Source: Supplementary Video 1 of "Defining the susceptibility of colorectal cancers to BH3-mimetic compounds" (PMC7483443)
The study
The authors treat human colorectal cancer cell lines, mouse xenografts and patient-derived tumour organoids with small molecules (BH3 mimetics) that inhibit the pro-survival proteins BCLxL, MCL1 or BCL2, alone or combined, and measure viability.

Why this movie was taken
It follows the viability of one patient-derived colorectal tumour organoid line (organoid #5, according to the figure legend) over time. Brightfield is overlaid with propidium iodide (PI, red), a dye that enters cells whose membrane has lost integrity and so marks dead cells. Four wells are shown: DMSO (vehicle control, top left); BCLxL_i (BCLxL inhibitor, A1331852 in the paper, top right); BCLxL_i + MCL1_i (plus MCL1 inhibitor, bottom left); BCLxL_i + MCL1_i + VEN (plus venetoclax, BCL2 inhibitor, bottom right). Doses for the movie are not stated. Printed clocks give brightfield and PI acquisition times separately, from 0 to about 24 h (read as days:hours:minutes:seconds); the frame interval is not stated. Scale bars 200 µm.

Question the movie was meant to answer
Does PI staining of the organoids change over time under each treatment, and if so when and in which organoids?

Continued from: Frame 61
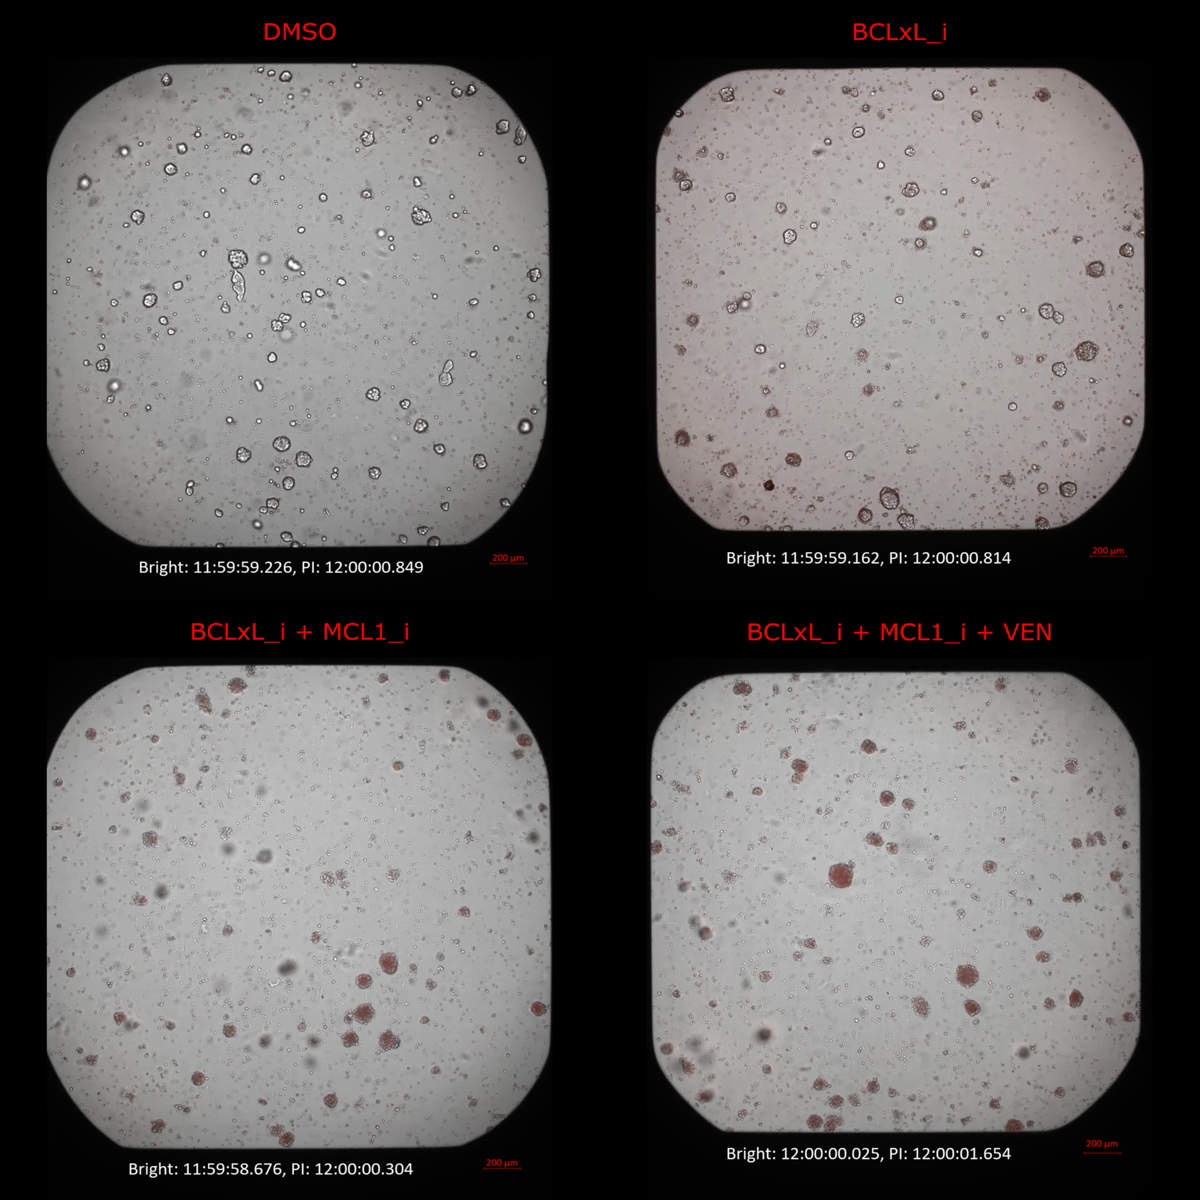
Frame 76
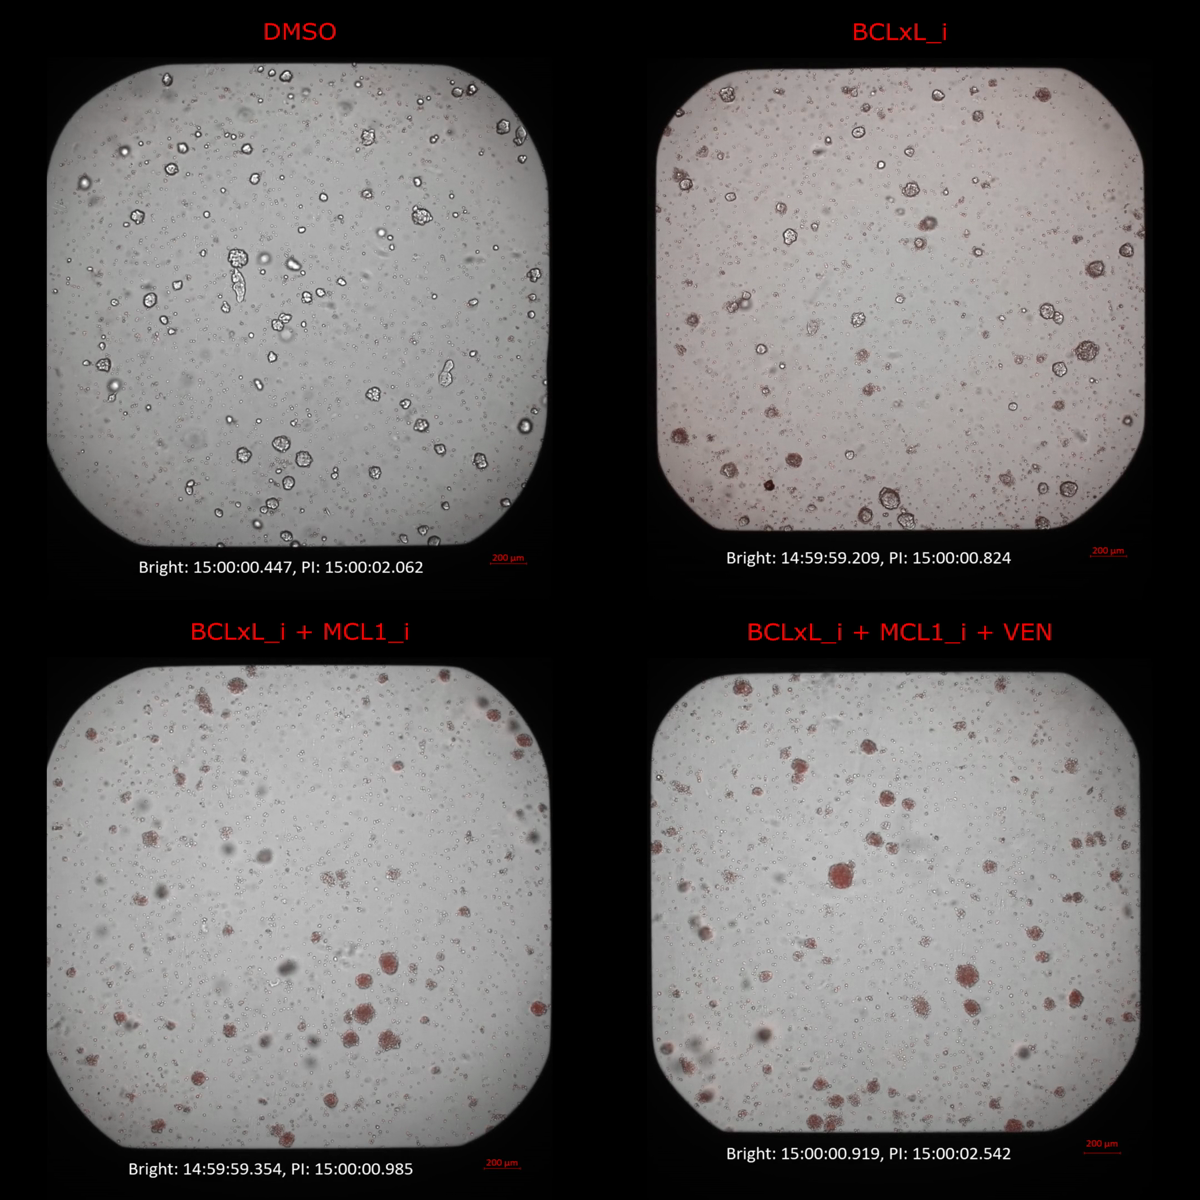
PI continues to accumulate from 12 to 15 h in the two wells lacking working BCLxL and MCL1, by somewhat less than a fifth under the triple combination and slightly more under BCLxL_i + MCL1_i. The small, loose clusters under BCLxL_i + MCL1_i that had only just begun to stain are now more clearly PI-positive, which makes delayed membrane failure more likely than survival for them. The larger corpses remain in place, slightly widened and granular, and none regains a smooth edge. Venetoclax adds no qualitative difference at this stage, though PI in already dead organoids could not reveal one.

Under BCLxL_i, the affected group grows again, to a little over twenty of 50 larger organoids, and those already positive stain more strongly. The others keep crisp outlines. This fits continued protection by MCL1 in about half of the organoids and its slow failure, or insufficiency, in the rest.

DMSO organoids remain without clear PI and keep the modest enlargement reached by 12 h. Living control clusters thus persist and probably grow slowly, while the same interval brings further membrane failure in the drugged wells.

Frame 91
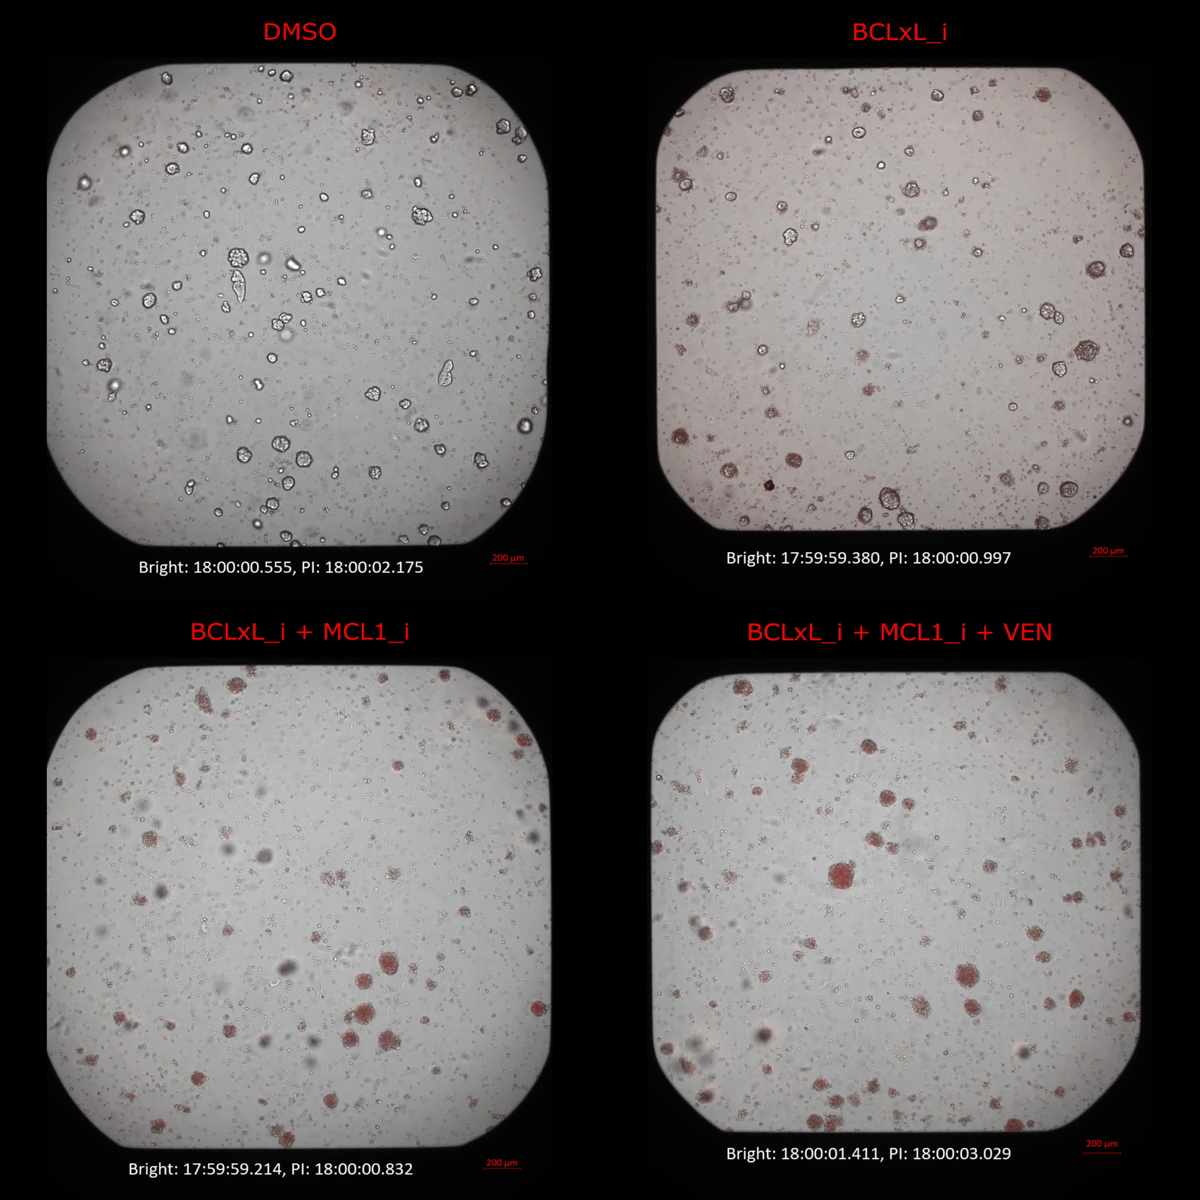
The two populations lacking working BCLxL and MCL1 still gain PI from 15 to 18 h, by about 15% in the larger clusters, with no visible rebound in organoid structure and no wholesale disintegration. The steady rise since onset suggests that dye keeps reaching nucleic acids in clusters already committed to death, as remaining membranes fail, chromatin loosens, or PI penetrates the packed interior; the movie cannot separate these. The unchanged background argues against display scaling as the cause.

Under BCLxL_i, the PI-positive group expands from a little over twenty to about 27 of 50 larger organoids. In a few, stained loose cells surround a clear, refractile core, so outer cells may die or be shed while inner ones keep their membranes. MCL1 probably still restrains BAX and BAK in the crisp-edged remainder.

DMSO organoids remain without clear PI. In one two-lobed organoid, the neck between the lobes fills in until they form a single tapered body, probably because its living cells are rearranging to merge the lobes, though a slight rotation could look similar.

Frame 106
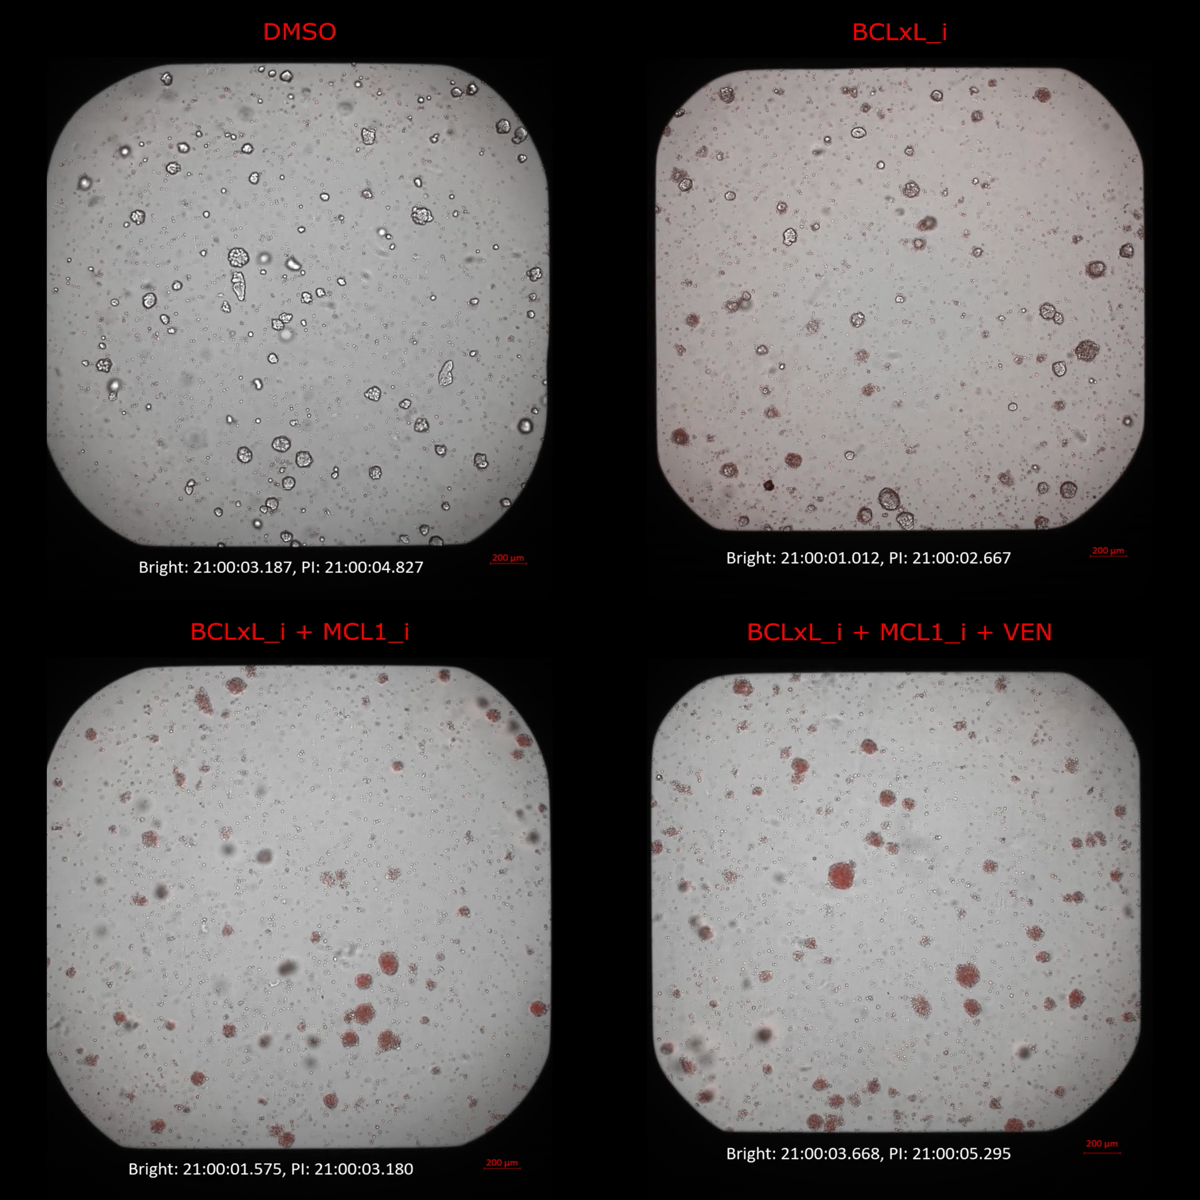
In the two populations lacking working BCLxL and MCL1, shapes barely change from 18 to 21 h, as expected of corpses held in place with no active cytoskeleton. PI still rises, by about 10–15%, so dye binding continues after the bodies have stopped visibly remodelling.

The DMSO organoids, by contrast, remain without clear PI and keep changing shape. The formerly two-lobed one keeps its merged, single outline, and a different elongated organoid, beside a large round cluster, becomes straighter and blunter at its ends. The gradual closing of the neck, with no return to two lobes, makes rearrangement by living cells more likely than rotation, which still cannot be excluded.

Under BCLxL_i, the PI-positive group still edges up, to about 30 of 50 larger organoids, many of them only weakly or partly stained, while the rest keep crisp outlines. Loss on this one inhibitor is thus spread over the whole 21 h and incomplete, whereas adding MCL1 inhibition produced PI entry in the first organoids within about 2–3 h. That gap fits partial cover by MCL1, with organoids differing in how long it holds.

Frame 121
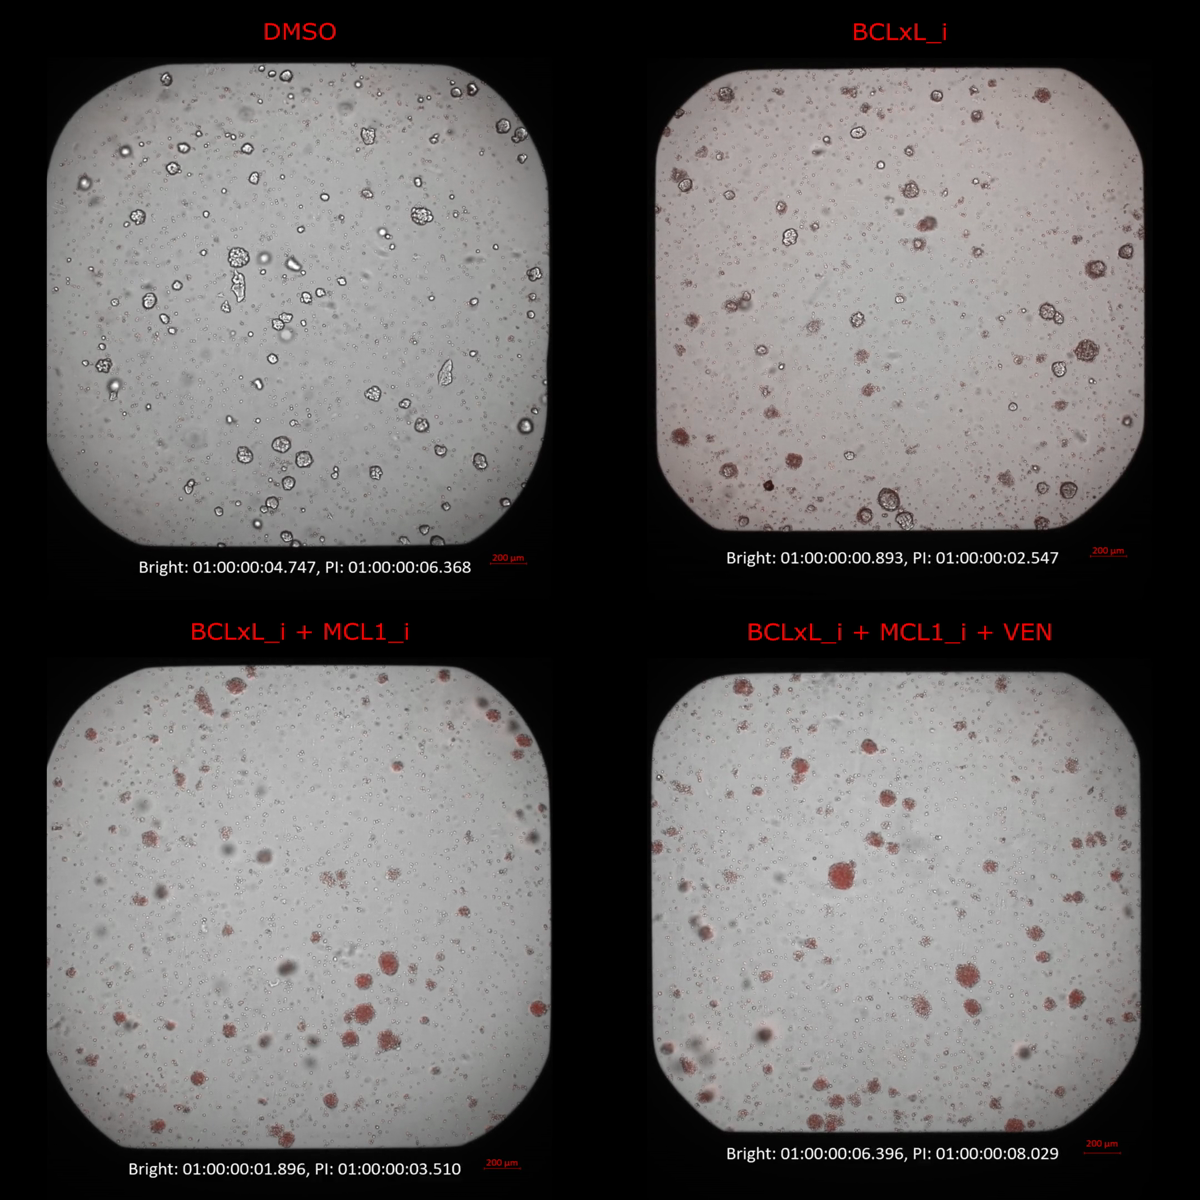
Only now do the two populations without working BCLxL and MCL1 approach a plateau: PI rises by less than 5% from 21 to 24 h, with or without venetoclax, and shapes stay fixed. Accessible nucleic acid is probably close to fully stained, and no organoid recovers. Venetoclax at most brought death forward slightly. Most of the small clusters that stayed grey for the first hours have become PI-positive, so they probably died late rather than surviving; a few out-of-focus ones remain unscored.

Under BCLxL_i, loss is slowing but has become extensive. Roughly half of the 50 or so larger organoids are stained above the background tint, between about 20 and 30 depending on how weak a signal is counted, and one of the largest is dark, granular and PI-positive. Others keep intact outlines, consistent with MCL1 restraining BAX and BAK, and a few combine a stained fringe with a clear core. The vulnerable cells may have less MCL1 or more BH3-only protein; in other work, death after BCLxL inhibition alone needs BH3-only proteins, whereas death after combined BCLxL and MCL1 inhibition does not [PMC6748112]. The movie measures neither.

DMSO organoids remain without clear PI. The elongated one beside the round cluster becomes spiky and more irregular, and the merged one tapers further, probably through cell rearrangement, though rotation remains possible.

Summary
Colorectal tumour cells survive while BCLxL, MCL1 and BCL2 together restrain BAX and BAK. In other cells, blocking too many of these guardians permeabilises mitochondria and activates caspases; PI enters only later, when the plasma membrane fails. All four wells began without discernible PI. Under the triple combination, organoids had darkened by 1 h and took up PI by 2 h. Under BCLxL_i + MCL1_i, most had darkened and slightly contracted by about 2 h, with faint PI in a few and more positive by 3 h. Staining then rose steadily, roughly doubling between 9 and 21 h, and levelled off only at about 21–24 h, while many dead clusters turned paler, widened and stayed in place. Under BCLxL_i alone, death spread slowly through the whole day, from one or two of about 50 larger organoids at 3 h to roughly half at 24 h, sometimes only in an outer fringe. DMSO organoids stayed without clear PI, enlarged modestly and changed shape. MCL1 therefore probably covers for blocked BCLxL, durably in some organoids and temporarily in others; BCL2 inhibition adds at most a small acceleration here.

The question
Yes, PI staining changes over time. The movie answers clearly for DMSO (no clear organoid staining, 0–24 h, only specks and faint edge traces) and for widespread staining in both combinations. The 2 and 3 h frames show its onset, first or strongest in the larger clusters under BCLxL_i + MCL1_i; the 6 to 21 h frames show continued strengthening, including late staining of small loose clusters, and the 24 h frame a near-plateau. For BCLxL_i, the 6 to 24 h frames show a steadily growing affected group, but background tint makes its size uncertain, about 20 to 30 of 50 at the end. One well per condition, without MCL1_i or venetoclax alone, cannot establish venetoclax's contribution, dependence on MCL1 alone, or synergy, and PI cannot prove apoptosis.

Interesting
First, organoids from one tumour respond unevenly to BCLxL_i, and so do parts of single organoids: at 24 h PI-positive clusters sit near intact ones, and some have a stained loose fringe around a clear core. They may differ in MCL1 or BH3-only protein levels, or outer cells may be more exposed or less healthy. I am fairly confident of the unevenness, not its cause. BH3 profiling or single-organoid MCL1 staining, with replicate wells, would test this.

Second, doomed organoids darken and contract slightly before or as PI enters, then become paler, wider and more granular while PI climbs for about 20 h. Condensation and blebbing, followed by swelling and leakage in secondary necrosis, could explain this. I am moderately confident, since focus may contribute and slow dye penetration could prolong the rise. Caspase-3/7 and mitochondrial-potential reporters, with and without a caspase inhibitor, could order the steps.

Third, a two-lobed DMSO organoid closes its neck between about 15 and 18 h and stays a single tapered body, whereas the dead clusters hold nearly fixed shapes by then. Its lobes may be merging by active cell rearrangement; I have moderate confidence, because the change is gradual and not reversed, though rotation could mimic it. Three-dimensional imaging with nuclear labels and myosin inhibition would distinguish these.

